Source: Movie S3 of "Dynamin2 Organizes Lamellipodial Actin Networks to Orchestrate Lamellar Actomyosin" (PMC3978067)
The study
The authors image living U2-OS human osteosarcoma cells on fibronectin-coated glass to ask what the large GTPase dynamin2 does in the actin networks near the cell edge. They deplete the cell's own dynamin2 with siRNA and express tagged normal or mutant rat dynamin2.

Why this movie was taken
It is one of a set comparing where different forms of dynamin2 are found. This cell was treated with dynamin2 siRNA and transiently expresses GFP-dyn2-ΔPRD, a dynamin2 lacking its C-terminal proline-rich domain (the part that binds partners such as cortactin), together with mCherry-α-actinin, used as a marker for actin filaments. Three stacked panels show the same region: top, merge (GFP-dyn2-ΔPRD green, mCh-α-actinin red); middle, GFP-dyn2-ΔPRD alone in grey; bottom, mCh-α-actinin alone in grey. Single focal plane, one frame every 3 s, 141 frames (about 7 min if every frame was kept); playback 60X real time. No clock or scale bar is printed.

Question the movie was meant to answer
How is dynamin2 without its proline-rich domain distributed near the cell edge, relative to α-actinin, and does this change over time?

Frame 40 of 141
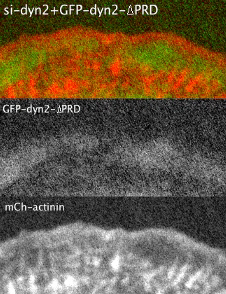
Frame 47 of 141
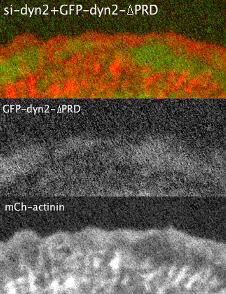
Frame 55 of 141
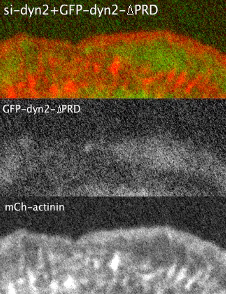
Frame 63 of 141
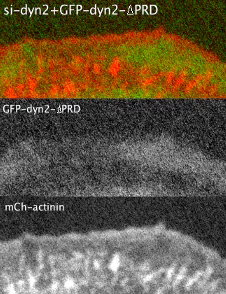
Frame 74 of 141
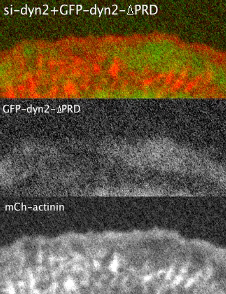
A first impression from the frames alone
Dyn2-ΔPRD gathers behind a crest as it peaks, around the start of its collapse. Seen in frames: a weak focus or band lies close behind the central crest in frames 40-45, and that crest then sinks into a notch by 53. A clearer patch forms near the peak of the later central lobe (125), persists as a strip (133-139), and the lobe sinks. The summary reported a rise after retraction; these two cases suggest the accumulation may already be present at the turning point. Inference: the membrane may fold or the lobe thicken as assembly fails, or dynamin2's lipid-binding and self-assembly regions, which remain without the PRD, may hold it on a membrane structure. A role in causing retraction is speculative.

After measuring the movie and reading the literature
Mutant dynamin2 pools behind lobes that turn
In the one cell filmed, a dynamin2 lacking its partner-binding tail forms brief bright pools a few micrometres behind protruding lobes, building up by about the time the lobe stops and lasting into its retraction; the authors already describe such pools, but why they form was not tested.

What was not tested comes first: nothing in these movies measures cell thickness or membrane, so the cause of the pools is open, and there is only one ΔPRD cell.

Dynamin2 normally marks the advancing rim of the lamellipodium. Without its proline-rich domain it leaves the rim and looks diffuse, yet the first reader saw it gather twice behind a central crest. Both gatherings are real. In the first, the crest peaks at frames 32-33, but a compact focus is clear only at 44-46, well into the collapse; a gentler rise at the same place starts during protrusion. In the second, the edge peaks near frame 124 and the patch is clear at 124-126, about 20 px behind it, and persists as a strip while the lobe sinks.

Timing over all peaks depends on how one measures. Following the moving edge, the signal rises after the peak in 11 of 12 events and exceeds a time-shift null and non-reversing sectors. But a retracting edge carries that window over brighter inner cytoplasm. At fixed places the rise comes before the peak in 11 of 12 events, with none afterwards close to the edge (6 of 12) and some afterwards deeper (11 of 12). With the edge at the same position, GFP is higher after the cycle than before in 10 of 11 events, while α-actinin is not (5 of 11). So the reader's suggestion that accumulation may already be present at the turning point survives, although the lags scatter widely.

The comparison cells narrow the claim. On the same-position test, close behind the edge, K5E5 (6 of 12), T141A (9 of 13, mean 0.3), S61D (4 of 8) and wild type (1 of 9) do not show it; deeper, S61D does (7 of 8). K5E5's apparent post-peak rise (12 of 13) was largely geometry.

The authors saw these pools and, for K5E5, judged them local increases of cytoplasmic volume, as in ΔPRD; their Fig 2A appears to show this very patch. Volume, or an actin-poor pocket, remains the best account (r -0.35 with α-actinin), but only at about 55%, because the other diffuse mutant does not share the timing. Lifting of the lobe in one focal plane, or binding to folded membrane, would fit too. A role in causing retraction has no support.

The nearest other report, Rap2 on retracting ruffles, concerns a membrane GTPase absent during extension. What remains new is a timing detail from one cell. A soluble fluorophore imaged with ΔPRD would decide it.

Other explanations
1. Optical geometry, about 20%: the lobe lifts or settles in the single confocal plane. Depth behind the edge alone is argued against by the same-position test (10 of 11), but lifting is not excluded.
2. Membrane-bound ΔPRD on folds or ruffles through its remaining lipid-binding regions, about 15%. For: compact foci at frames 45, 51, 127, a strip at 133-139, and absence of the timed rise in K5E5. Against: broad pools dominate; no clear AP2 puncta in Fig S3A-B. Untested.
3. Binding to retracting actin or bundles, about 7%. Against: r -0.35 with α-actinin.
4. Noise, about 3%: the time-shift null is exceeded, though neighbouring sectors of one cell are not independent.
5. ΔPRD causing the collapse: untested. Being present at the turn is compatible with it but is not evidence for it.

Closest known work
PMC3978067 (source, opened by passages): same movie, same pools, volume explanation offered for K5E5. Left as new: only the timing, that ΔPRD at fixed places rises by the turning point (11 of 12 events, one cell).
PMC12752515 (Rap2, opened by passages): GFP-Rap2a accumulates as lamellipodial ruffles retract (10 cells, 60 ruffles). A membrane-targeted GTPase on the ruffle itself, and absent during extension, so the timing differs from the fixed-pixel result here.
PMC5730206 (IQGAP1, opened by passages): protein and domain mutants in retracting areas of melanoma cells; different protein and scale.
PMC9127447 (dynamin2 K562E): search hit only, not opened.

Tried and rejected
My first draft said the pools mainly follow retraction and repeat in K5E5 (12 of 13). The fixed-pixel and same-position controls overturned both: the edge-relative measure mostly reflects the edge withdrawing over brighter inner cytoplasm.
Also against or mixed: earlier position-binned difference was +5 to +6 in ΔPRD but 0.2-0.9 in K5E5; edge-relative 3-8 px rise only 8 of 12, and fixed pixels there fall (-6.2, 3/12 positive); single-frame contrast too noisy to date onset; S61D rises at 10-20 px (7/8), so a deep post-peak rise is not unique to ΔPRD; lags of the fixed-pixel maximum scatter from -12 to +10 frames. K5E5 offered only 4 non-reversing windows. Searches for a soluble-marker control found no direct test.

